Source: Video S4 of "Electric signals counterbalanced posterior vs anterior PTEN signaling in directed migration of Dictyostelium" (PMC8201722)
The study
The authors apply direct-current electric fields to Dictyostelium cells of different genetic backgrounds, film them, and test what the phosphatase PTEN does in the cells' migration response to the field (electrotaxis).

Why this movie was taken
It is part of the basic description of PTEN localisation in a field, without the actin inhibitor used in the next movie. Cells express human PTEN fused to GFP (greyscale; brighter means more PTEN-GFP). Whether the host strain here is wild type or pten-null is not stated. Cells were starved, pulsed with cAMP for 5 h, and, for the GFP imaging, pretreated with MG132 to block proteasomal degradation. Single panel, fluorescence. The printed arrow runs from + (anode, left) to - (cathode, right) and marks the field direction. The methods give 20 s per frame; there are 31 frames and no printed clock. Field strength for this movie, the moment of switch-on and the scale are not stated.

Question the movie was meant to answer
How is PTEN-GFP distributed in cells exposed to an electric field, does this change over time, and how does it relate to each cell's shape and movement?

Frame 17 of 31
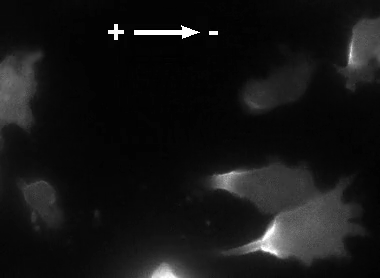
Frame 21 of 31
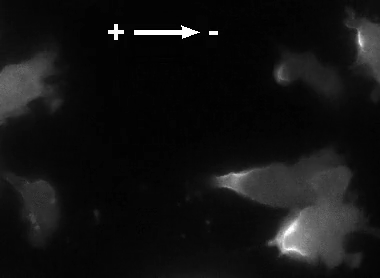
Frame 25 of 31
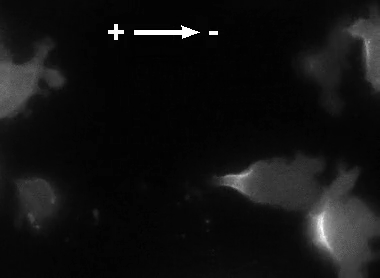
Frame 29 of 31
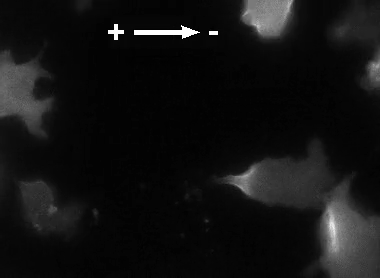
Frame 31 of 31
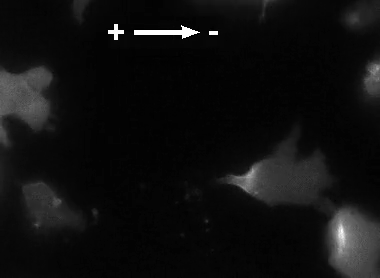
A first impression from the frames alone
A cell keeps a PTEN patch on its cathode-facing side, opposite to the other polarised cells. Seen: after about 280 s as a rimmed, nearly immobile sphere, the cell spreads. Its rim fades but a patch remains on the cathode-facing side (about 17-25), while lobes go across the field and toward the anode. Later it extends a cathode-side lobe beside a bright spot (28-31). Inference: inherited rim asymmetry may outweigh the field while a cell first spreads, or this cell may not sense the field. The late lobe near the patch also shows that residual PTEN does not reliably block protrusion. A carried bright body complicates the late frames.

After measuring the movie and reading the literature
Cathode-side bright spot: weak case for PTEN
In one round amoeba that spreads in an electric field, a tiny bright spot stays on the cathode-facing edge while the rest of the PTEN rim fades, but nothing shows that the spot is PTEN holding out against the field, and the brighter body seen there later is debris that began outside the cell.

Most motile cells in this field carry PTEN-GFP as a crescent at the rear. One small cell stays round for 15 frames with PTEN around its rim, then spreads. The first reader saw a PTEN patch left on its cathode-facing side and proposed that inherited asymmetry may outweigh the field, that the cell may not sense it, or that residual PTEN does not stop protrusion. No membrane marker or second undrugged spreading sphere exists here, so none of these causes can be tested properly.

The spot itself is there. It holds one place within a few pixels in frames 16-27 and keeps its brightness, while the anode-side rim falls by about a third. This goes against my first account, that it merely stands out because the cell's interior dims; dimming helps but is not everything. Yet the spot is tiny, does not grow, and sits where the first lobe joins the round body. A fold, an adherent speck and locally retained PTEN would look alike. Nor was it distinctive earlier: rim maxima occur as often elsewhere on the sphere.

Inheritance predicts the wrong place. In 15 of 15 sphere frames the rim is biased to the top or upper anode side, and the cathode side is dimmer than the anode side. The lowest sectors, south and south-east, are where the first broad lobe emerges. That agrees with known exclusion of PTEN from protrusions, in one cell. This lobe also points partly towards the cathode, which the reader missed. Later lobes across and against the field are not unusual: about half of wild-type pseudopods in the paper lie more than 30 degrees off the field direction.

The bright spot beside the late cathodal lobe is a different object. Two bodies lie outside the sphere from frame 1; the cell covers them, and the upper one is carried to the cathode-side edge by frame 28. It is visible apart from the edge spot in frames 26-27. It says nothing about PTEN and protrusion.

The pattern is not repeated. After latrunculin washout, 3 of 3 measured PTEN-GFP cells were brighter on the anode side at 180 s, including one round cell that began cathode-brighter; its cap faded later. Drug treatment makes these imperfect controls.

The paper prints this cell while round (Fig. 2c,d), and I found no discussion of its spreading. What remains is one unidentified spot in one cell. A local edge feature plus carried debris is likeliest (about 60%); weak real PTEN retention stays possible (about 25%).

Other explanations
1. Genuine weak PTEN retention on a concave shoulder (about 25%). For: selective persistence, place. Against: small, never grows; no marker.
2. Inherited rim asymmetry outweighs the field (about 5%). Against: 15 of 15 sphere frames point to top/upper anode side, so it predicts the patch elsewhere. In S6 1 of 1 round cell starts cathode-brighter (anode/cathode 1.34/1.56) and becomes anode-brighter (1.59/0.89) by 180 s, fading to 0.93/0.83 at the end. That cell had LatA, so it is an imperfect test.
3. Cell does not sense the field (about 10% as main cause). For: near-complete rim although Fig. 2c dates frame 1 to 120 s of field; mixed lobes. Against: weak anode rim bias; first lobe SE, last lobe cathodal. Lateral and backward pseudopods are ordinary: the paper's Fig. 6k gives 30% tangential and 19% against the field in 12 WT cells. One cell cannot decide.
4. Residual PTEN does not block protrusion. Not supported: the bright body beside the late lobe is debris, and the first lobe starts beside the spot in a PTEN-poor sector. Untested rather than refuted in general.

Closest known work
Nearest: PMC8201722 (source, opened): prints this cell while round (Fig. 2c,d) and reports anode-side PTEN in responders; does not treat its spreading.
PMC3199247 (opened, passages): asymmetric PTEN in cells recovering from actin loss, crescents that circulate or alternate without a cue. Same: PTEN asymmetry without an imposed direction. Differs: no field; moving crescents, not a fixed spot.
PMC6203803 (opened, passages): PTEN and PIP3 domains exclude each other, PTEN absent at the leading edge. PMC3542079 (opened, passages): PTEN on membrane except at the pseudopod; uniform in a non-polarised cell. Same: rim, and breakout from PTEN-poor membrane. Differ: no field or spreading sphere.
PMC8942472 (opened, passages): wave bias in giant cells takes about 10 min in a field; slow response is ordinary. No PTEN patch.
Left as new: only an unexplained spot in one cell. Seven searches gave no cathode-side PTEN patch in a spreading cell.

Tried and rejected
Masks merged sphere, halo and debris; rim re-measured on a fitted circle. A check took the maximum in a broad box and in early frames read another rim point near (54,196), so its before/after contrast is replaced by the fixed window of a check. The claim that the spot stands out only through interior dimming was tested in a check and narrowed. The big-cell control column of a check is useless because that cell moves away. A check ratios merge touching cells; only isolated cells used. In a check, rows with merged cells or the printed arrow were ignored.

